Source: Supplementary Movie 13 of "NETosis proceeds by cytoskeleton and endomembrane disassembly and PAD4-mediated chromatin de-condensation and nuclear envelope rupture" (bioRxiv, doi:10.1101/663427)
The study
Neutrophils can expel their DNA as extracellular traps, a process called NETosis. The authors film human and mouse blood neutrophils and neutrophil-like dHL-60 cells (human HL-60 leukaemia cells differentiated with DMSO), with labelled cell parts, after stimulating NETosis.

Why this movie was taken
To follow the plasma membrane and the DNA in the same living dHL-60 cell treated with 4 µM ionomycin, a calcium ionophore. Left panel: DIC. Middle: CAAX-mApple, a plasma membrane marker (grey). Right: overlay of CAAX-mApple (magenta) and DNA (yellow). The legend gives the DNA label as SiR-DNA; the text also mentions cells with histone H2B-mEmerald, so the exact DNA label is unsure. Time-lapse DIC and spinning-disk confocal images, one plane 3 µm above the coverslip. The "+Ionomycin" label is already present in the first frame. The printed clock runs from -13.5 to 60.0 min; zero is a reference event scored by the authors, not ionomycin addition. The legend says one image every 2 min, but the clock and frame count suggest about 1.5 min. Scale bar 5 µm. White arrowheads were added by the authors.

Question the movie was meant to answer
What happens to the plasma membrane and the DNA over time after ionomycin, and how are their changes related in time and place?

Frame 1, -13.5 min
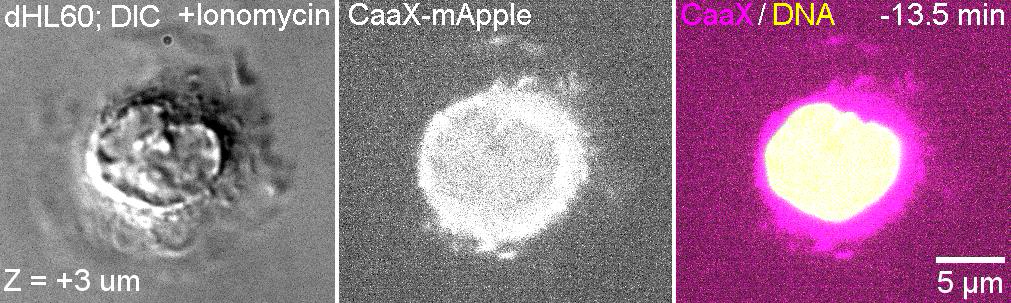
The system is one neutrophil-like dHL-60 cell, whose plasma membrane, cortex, granule-bearing cytoplasm and nuclear envelope all lie between its chromatin and the outside. Neutrophils normally crawl, engulf microbes and release granules; in NETosis they instead expel their chromatin to trap pathogens. Ionomycin bypasses receptors by letting calcium in. In other work, this calcium activates PAD4, which citrullinates histones and loosens chromatin, and the nuclear envelope and plasma membrane must then open. The experiment asks in what order, and where, the membrane and DNA change.

The cell is already exposed to ionomycin, but its compartments still look separate. The DNA forms a compact, sharp-edged mass with a notch on one side, probably a trace of nuclear lobing, and it fills much of the cell's cross-section. CAAX-mApple, anchored by its lipid tail, is bright in the surrounding band and dim over the nucleus. That band is too thick to be plasma membrane alone, so it probably includes internal membranes and out-of-focus surface. The surface carries small ruffles or blebs, and faint membrane patches lie beyond it: perhaps shed vesicles, a known calcium response, or protrusions crossing this plane. No DNA is visible outside the nucleus, though the saturated display could hide subtle chromatin loosening.

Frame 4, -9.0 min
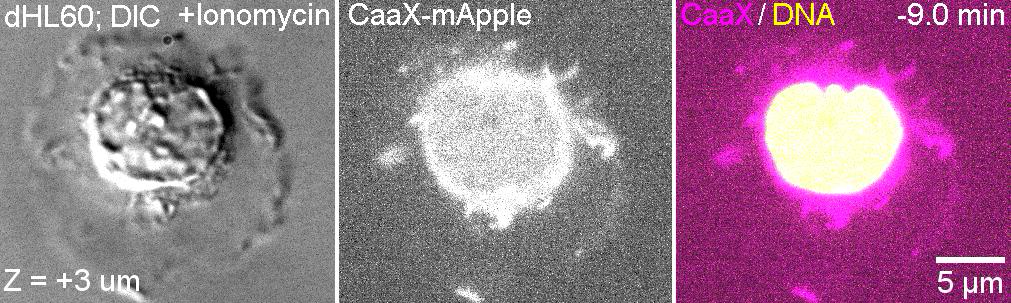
The cell is still motile: it spreads a thin skirt of lamella around its base, throws up ruffles from it, and carries its nucleus almost 2 µm toward the indented side in 4.5 min. The membrane patches beyond the body change position every frame, and many coincide with folded, curving edges in DIC. This favours protrusions crossing the imaging plane over the shed vesicles I suggested earlier, though a few isolated spots could still be vesicles. Such rapid ruffling and body movement normally need actin, so the cortex is probably still working despite the ionophore; actin is not labelled here.

The CAAX-mApple band around the nucleus has thinned on most sides, and the body's cross-section is slightly smaller. Cytoplasm and membrane have probably moved down into the spreading lamella, below this plane, although loss of membrane cannot be excluded.

The nucleus changes outline and its indented side now shows two clefts, consistent with a lobed nucleus turning or being deformed by the moving cell. The DNA stays sharply bounded, with no sign of release, so surface remodelling is under way while the chromatin remains confined.

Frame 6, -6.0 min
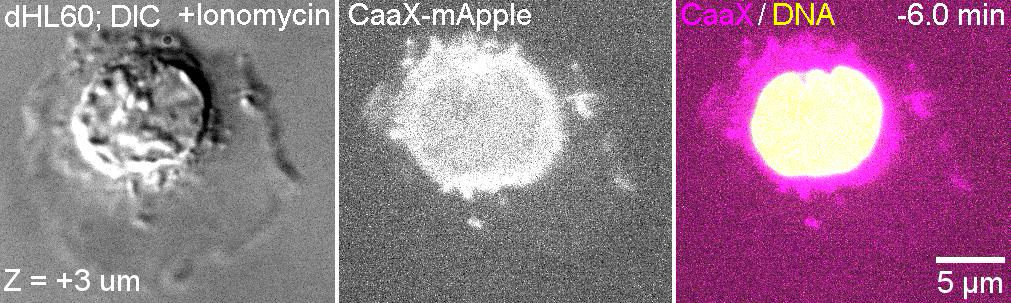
The cell keeps shifting its body over its lamella and redistributing its surface. Nucleus and body together move about 1.5-2 µm further toward the cleft side of the nucleus, continuing the direction of the previous minutes at about 0.5 µm/min, while a fixed speck beside the cell stays put, so this is not stage drift. That is slow for a neutrophil and part of the lamella stays spread behind it, so the body seems to creep over an attached lamella rather than crawl freely. Ruffles on the opposite flank come and go within 1.5 min, and spiky protrusions gather on the cleft side, where the CAAX-mApple band widens again. The thinning I described earlier is therefore at least partly reversible and fits membrane moving through this plane better than lasting loss. Actin and myosin probably drive this, as in other motile leukocytes, but neither is labelled.

The nucleus is carried along with its two clefts still facing the same way, which favours true lobing over rotation. CAAX-mApple stays dim over the nucleus and the DNA edge stays sharp, so the surface is active but the chromatin is still confined.

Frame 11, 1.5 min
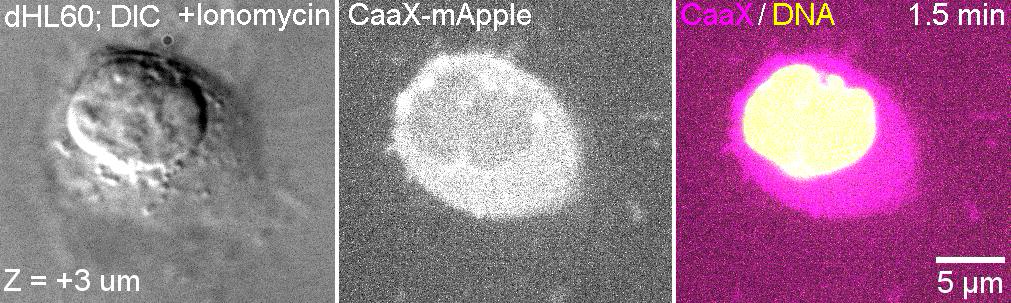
The cell stops ruffling and rounds into a smooth, lopsided body, and its nuclear interior changes in the same minutes. The nucleus, carried about 2.5 µm further by -1.5 min, drops back about 2 µm by 1.5 min, as if the forces moving it were lost. A diffuse bulge of CAAX-mApple appears by -1.5 min on the flank away from the clefts and by 0 min reaches 3-5 µm beyond the nucleus. Ruffles and lamella edges fade in DIC, leaving a few spikes at 1.5 min. This fits a failing actin cortex. The authors' group sets time zero at the first vesicle shedding seen in DIC and finds that actin disassembly always precedes it (PMC7502743). Separate membrane spots beside the cell at -1.5 and 0 min could be such vesicles or protrusions cut by this plane. The bulge could be retracting lamella and cytoplasm, swelling, or a large bleb.

Between 0 and 1.5 min the coarse DIC texture over the nucleus falls to about half, while cytoplasmic granules and a nearby speck stay sharp. Focus is therefore an unlikely cause; dense chromatin is probably loosening and becoming more uniform. The cell's overall DIC contrast does not drop, so there is no sign that it has lost its contents. The DNA keeps its clefts and sharp edge: chromatin changes inside the nucleus before any visible release.

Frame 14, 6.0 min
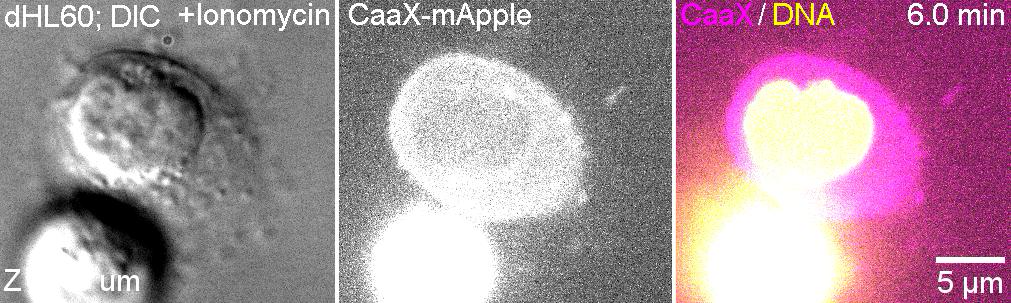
The cell settles into a smooth, egg-shaped body, consistent with a surface no longer driven by actin. The last spikes go by 4.5 min, leaving only small bumps on the bulging flank, and no ruffles return. The bulge persists with little growth, so it is not a transient bleb.

At 3 min separate CAAX-mApple spots, some rounded, lie up to several micrometres from the cell; most are gone by 4.5 min. With ruffling over, shed vesicles drifting through the plane become the likelier reading, reversing my preference at -9 min for this later phase. Calcium is known to trigger such shedding.

The DNA edge withdraws from the membrane on the cleft side, widening that gap from about 1 to 2 µm, and the clefts simplify towards one main notch. The nucleus is probably starting to lose its lobes, though tilting could look similar. The DNA remains confined: the glare near the cell comes from a rounded, probably loose, neighbour that drifted in.

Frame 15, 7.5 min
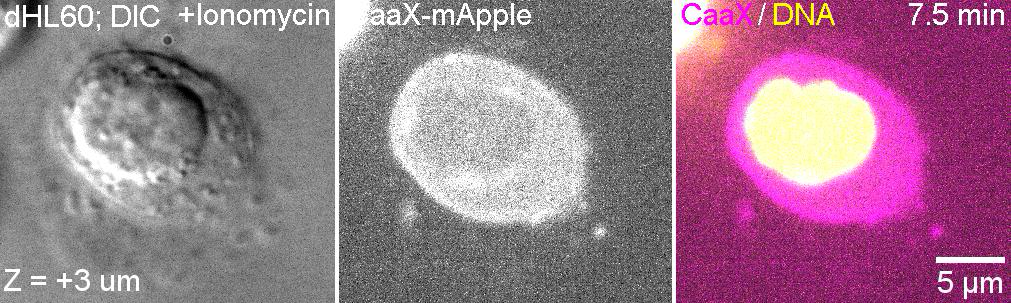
The cell itself barely changes over this interval. It stays smooth and egg-shaped with no new ruffles, as expected if its actin machinery remains idle. The bright neighbour has left its flank, and the cell was not dragged along, so it is probably still attached to the coverslip.

With that glare gone, the DNA shows a continuous, sharp border on the side that was obscured. It keeps its main notch and has not spread into the cytoplasm, so chromatin remains confined and the earlier brightness there was not release. CAAX-mApple also forms an unbroken rim in this plane, with no visible gap. A brighter patch inside the cell beside the nucleus probably marks internal membranes, such as Golgi or endosomes, which CAAX proteins often label.

Two membrane spots lie just outside the quiet cell, without detectable DNA. They are probably shed vesicles, though thin protrusions or debris remain possible.

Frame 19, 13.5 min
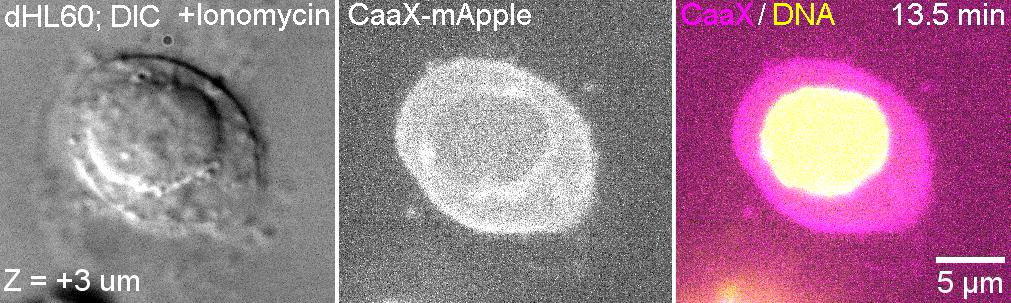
The nucleus loses its lobes and rounds up, the clearest change in nuclear shape so far. Its main notch shallows by 9 min, is almost gone by 10.5 min, and leaves a smooth oval by 12-13.5 min. The progressive flattening with little change in DNA cross-section favours true delobulation, as I suspected at 6 min, though tilting is not excluded. The DIC texture over the nucleus keeps smoothing, falling by about a further quarter from 7.5 to 13.5 min, so chromatin is probably still loosening as the lobes merge. Weakening of the lamina or loss of cytoskeletal forces holding the lobes could contribute; neither is labelled here.

The nucleus also shifts inward, widening the gap to the membrane on its nearer side from about 1.3 to 2 µm, while its sharp DNA edge shows no escape into the cytoplasm. Small membrane bumps and spots come and go around 9-12 min, consistent with residual vesicle shedding, then mostly disappear. CAAX-mApple remains a continuous rim in this plane, so nuclear rounding follows the loss of ruffling but precedes any visible breach.

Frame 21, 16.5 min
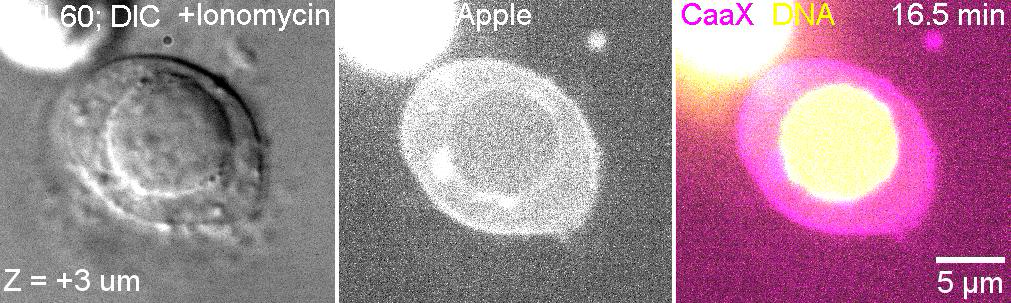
The nucleus finishes rounding: the smooth oval of 13.5 min, about 9.4 by 8.1 µm, becomes a nearly circular disc about 8.6 µm across, mostly by 15 min. Its DNA cross-section hardly changes, so the chromatin is reshaping rather than obviously swelling in this plane. This fits a nucleus relaxing as its lamina weakens or cytoskeletal forces are lost, though neither is labelled. The nucleus also keeps moving inward, widening the gap on its nearer side from about 2 to 3 µm.

In that widening gap, the CAAX-mApple patch becomes compact and much brighter, and a second patch brightens along an adjacent nuclear edge. Internal membranes, perhaps Golgi or endosomes, are probably clustering there, or moving into this plane as the nucleus shifts.

A round membrane body without detectable DNA, about 1.3 µm wide, appears beyond the cell, probably a shed vesicle. The DNA edge stays sharp and the visible membrane rim unbroken, so chromatin remains confined; the glare comes from a drifting neighbour.

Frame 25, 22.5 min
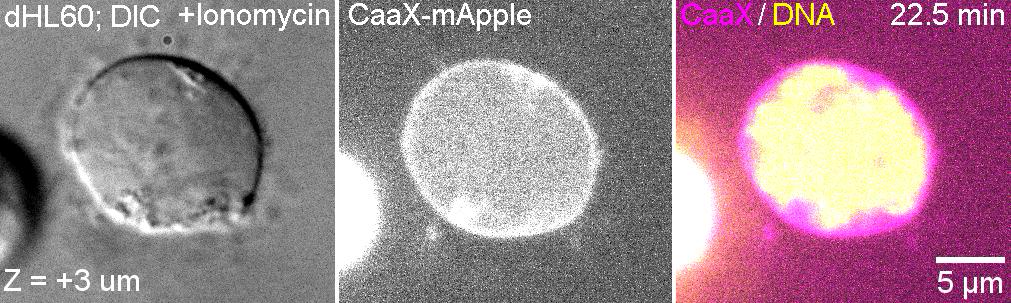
The nucleus gives up its boundary and chromatin floods the cell interior, the most abrupt event so far. Between 16.5 and 18 min the nuclear outline in DIC vanishes, and the DNA goes from a smooth 8.6 µm disc to an irregular mass about 12-13 µm across, roughly doubling its cross-section. Such speed and the ragged edge fit nuclear envelope rupture, with already loosened chromatin expanding through the opening. The envelope is unlabelled, so extreme swelling of a still-closed nucleus is less likely but possible.

The chromatin displaces the cytoplasm: the broad CAAX-mApple band is reduced to a thin rim, while membrane patches and granular material are pressed against the cell edge, indenting the DNA. After 18 min the DNA settles more slowly, and the cell rounds slightly without clear enlargement.

CAAX-mApple forms an unbroken rim in this plane at 22.5 min, and no DNA is visible beyond it. The chromatin has therefore left its nuclear compartment while the plasma membrane still appears to contain it.

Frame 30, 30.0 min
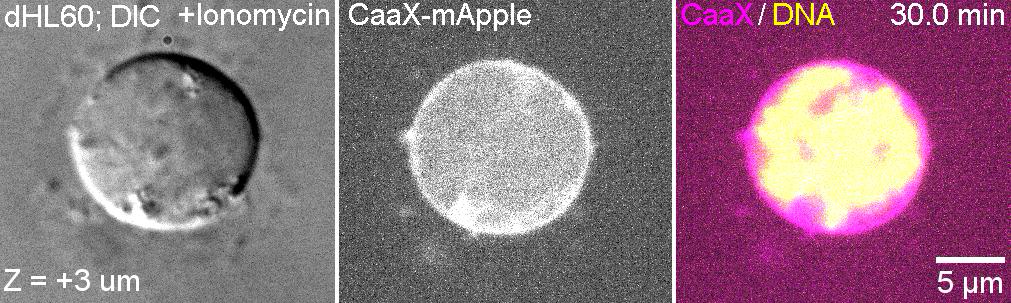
The cell holds its released chromatin inside and slowly relaxes into a near-circle. Its cross-section goes from an oblique oval about 14 by 13 µm to about 13 µm across, gradually, with no sudden step. This could reflect loss of remaining adhesions and cortical support, leaving membrane tension to round the surface. The cell may have become taller, so the slightly smaller profile does not show volume loss, but it gives no sign of swelling in this plane.

The chromatin has largely stopped expanding and now follows the shape of the cell. Two small DNA-poor gaps appear by about 25.5 min and persist alongside the older cleft. They are probably trapped organelles or unevenly spread chromatin. The large membrane patch still indents the DNA.

CAAX-mApple bumps and spots come and go at the surface without detectable DNA, consistent with continued vesicle shedding. The rim remains unbroken here, so the plasma membrane has contained the chromatin for at least 12 min after it filled the cell.

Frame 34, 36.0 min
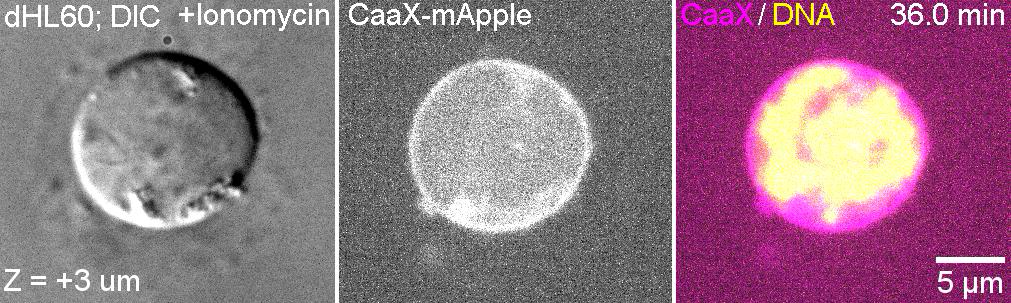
The cell still holds its chromatin behind the plasma membrane, while the chromatin inside becomes less evenly spread. The DNA-poor gaps persist and the older cleft extends, mostly between 34.5 and 36 min, into a curved channel reaching towards the neighbouring gap. Its edge also draws back slightly from the membrane-rich side. Chromatin may be slowly rearranging around trapped organelles or envelope remnants, or drifting through this plane; slight dimming of a saturated DNA signal could also reveal existing gaps.

The cell stays about 13 µm across and nearly circular, so there is no sign of progressive swelling towards rupture in this plane. CAAX-mApple remains an unbroken rim, now for 18 min after the chromatin filled the cell, with no DNA visible outside.

A small membrane bump returns near the large internal patch, probably from continued vesiculation. A DNA-free membrane body about 2 µm wide appears only at 31.5 min, probably a drifting vesicle whose source is unknown.

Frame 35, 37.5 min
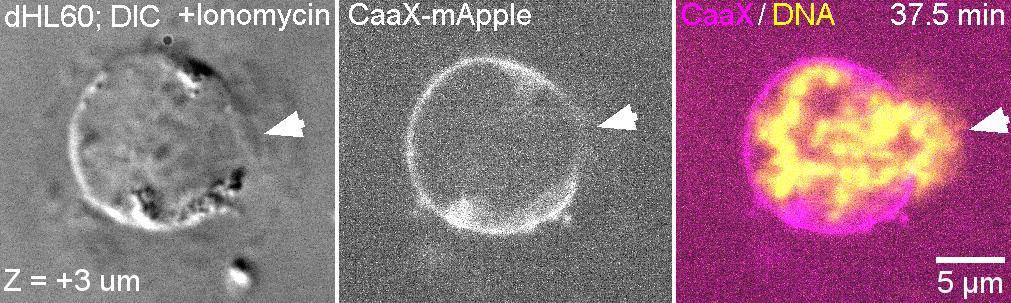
The plasma membrane ruptures and the cell begins expelling its chromatin, within one 1.5 min interval. On one flank, where DNA lay close under a thin rim, CAAX-mApple fades over about 6 µm, and DNA projects 2.5-3 µm through that gap. Elsewhere the rim keeps its curve and about 13 µm width, so this is a local opening rather than general lysis. The hole may have started smaller and widened as chromatin pushed out.

The cell also loses much of its soluble content in this interval. Its overall DIC contrast, roughly constant until 36 min, drops to about half, and the internal CAAX-mApple haze falls by nearly 80%, while membrane patches and granular material stay behind. The membrane had thus apparently kept the cell's contents in until now, although a slow or small leak would be missed. The DNA becomes a mottled mesh with a diffuse front, consistent with chromatin loosening as it leaves, although reduced saturation also exposes texture.

Breach comes about 20 min after chromatin filled the cell, without visible prior swelling. In other neutrophils the cortex softens and swelling chromatin presses on the membrane until it breaks (PMC6138659); neither is measured here.

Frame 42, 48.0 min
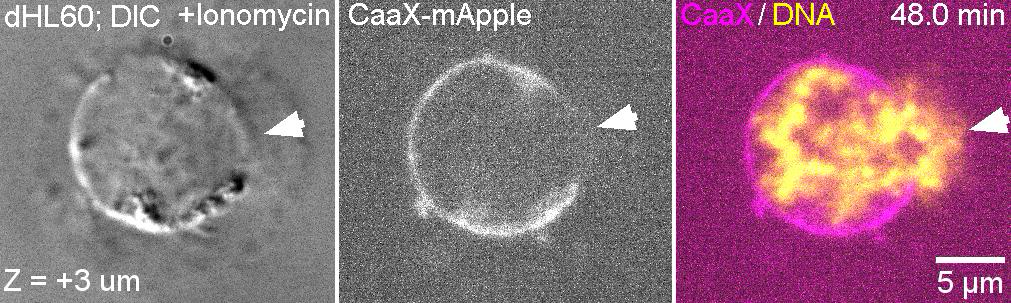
The chromatin stops surging outward after its initial escape, leaving the cell as an open shell with a stable DNA plume. DNA still projects about 3 µm through the same flank, and its furthest front barely advances in 10.5 min. Outside, the chromatin loosens and spreads a little sideways, becoming more diffuse with DNA-poor holes, while most of the DNA in this plane stays inside. The stall suggests that the driving pressure was spent at rupture, with entangled or tethered chromatin resisting further exit, although DNA could be leaving above or below this plane.

The plasma membrane does not visibly reseal. The CAAX-mApple gap persists, perhaps slightly wider, whereas the remaining rim keeps its curve and about 13 µm width. A faint DIC contour still crosses the opening, possibly membrane outside this plane. Most of the bright internal membrane patch fades by 40.5 min, but granular clumps stay attached to the shell. Small surface membrane bumps still vary, so they no longer necessarily indicate active shedding.

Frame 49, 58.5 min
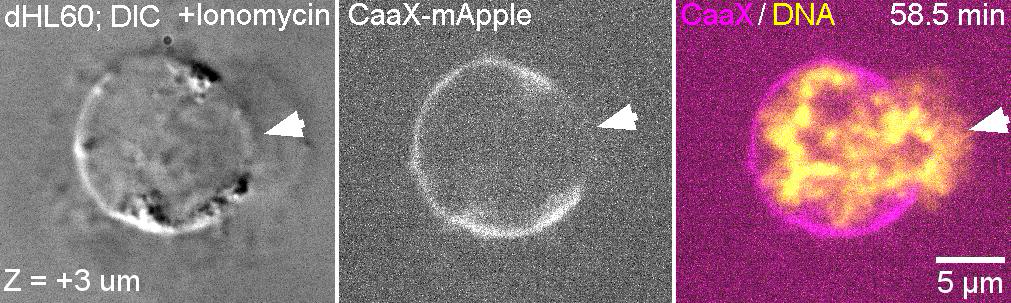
The cell has reached a nearly static end state: an open shell holding a partly expelled chromatin network. The same DNA strands and DNA-poor holes stay recognisable for 10.5 min, inside and outside the shell, and the plume front creeps outward by less than 1 µm, if at all. Freely dispersing DNA would have blurred or drifted away, so the chromatin probably behaves as an entangled, gel-like mesh, still anchored in the cell. This strengthens the view that outward pressure was spent at rupture.

The CAAX-mApple gap stays open, with no membrane growing across it. In other work, living cells reseal small wounds within seconds to minutes, so repair has probably failed or the hole is too large. The remaining rim keeps its size and curve, and granular clumps stay attached to it. A membrane tag on the flank away from the breach flickers in and out of this plane, probably by passive motion rather than active shedding.

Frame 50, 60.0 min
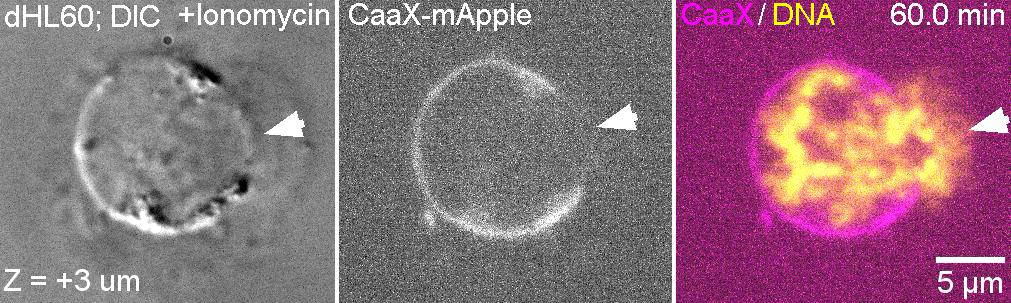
The open shell and its chromatin mesh do not visibly change in this last interval: the CAAX-mApple gap, the DNA strands and holes, and the plume front all stay in place. The small DNA-free membrane tag opposite the breach reappears just outside the rim, which fits the passive flicker noted before rather than new vesicle shedding. With no sign of resealing some 22 min after rupture, the cell has probably lost the ability to repair itself.

The movie therefore shows a sequence in this one cell: ruffling stops and nuclear texture smooths by about 1.5 min, the nucleus rounds by 15 min, chromatin fills the cell by 18 min, and the plasma membrane opens locally only by 37.5 min. DNA exits through that opening and, in this plane, only partly. The order and shared site, with the cell's optical contrast dropping only at the opening, suggest that membrane rupture is a separate, later barrier to chromatin release, but they do not show what causes it.

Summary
A neutrophil-like cell must get its chromatin past the nuclear envelope, cytoplasm and plasma membrane to make an extracellular trap. Ionomycin admits calcium, which in other work activates PAD4 and loosens chromatin. This cell first ruffled and crept over its lamella, its lobed nucleus sharply bounded (-13.5 to -3 min). Ruffling faded by about 1.5 min and the cell became smooth by 6 min, probably because its actin cortex failed, with spots suggesting vesicle shedding. Between 0 and 1.5 min the DIC texture over the nucleus halved, probably an early loosening of chromatin, and it kept smoothing as the lobes disappeared by 13.5 min and the nucleus became nearly circular by 15-16.5 min. Between 16.5 and 18 min its boundary vanished and DNA filled much of the cell, fitting envelope rupture. The plasma membrane then held the chromatin for about 20 min while the cell rounded without visible swelling. Between 36 and 37.5 min it opened on one flank, the cell's DIC contrast fell by half, and DNA projected about 3 µm through the gap. By 60 min an unsealed shell still held much of the DNA.

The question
Mostly answered for this cell: the movie gives order and place clearly, but cause only weakly. The surface quiets and the nuclear interior begins to smooth at almost the same time, by 1.5 min, while the DNA stays confined (compare -13.5 and 6 min). The nucleus rounds by 16.5 min, and DNA spreads inside an unbroken CAAX-mApple rim from 18 to 36 min. At 37.5 min the rim opens locally and DNA exits at that same site, where both remain at 60 min. DNA release therefore takes two steps separated by about 20 min. DIC contrast shows no drop until the second step, so this cell probably kept most of its contents until the membrane opened. One plane every 1.5 min cannot show whether a small hole came before DNA exit, whether chromatin pushed it open, or whether DNA escaped elsewhere.

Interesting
First, the membrane opens where DNA lay close to a thin rim, between flanks holding granular clumps and membrane patches. DNA lay equally close at other places that held, so contact alone does not set the site; missing cortical support might. The cell was nearly circular for several minutes before rupture, as in other neutrophils, where the old long axis and nuclear position help predict the site (PMC6138659). This is one cell; fast 3D imaging of DNA, membrane and F-actin across many cells would test it.

Second, the late loss of contrast differs from another dHL-60 cell in the same study, in which contrast falls and plasma membrane permeabilization is marked more than 10 min before DNA spreads from the nucleus. Early leakage may thus not be needed for nuclear rupture, though a slow leak could escape DIC. My confidence is moderate; a soluble cytosolic marker filmed with DNA would test it.

Third, the plume stalls at about 3 µm and its strands stay recognisable from 48 to 60 min. The chromatin is probably an entangled or tethered gel whose outward pressure was spent at rupture. I am fairly confident of the stall in this plane, less of the cause; adding DNase or flow after rupture, with z-stacks, would test it.

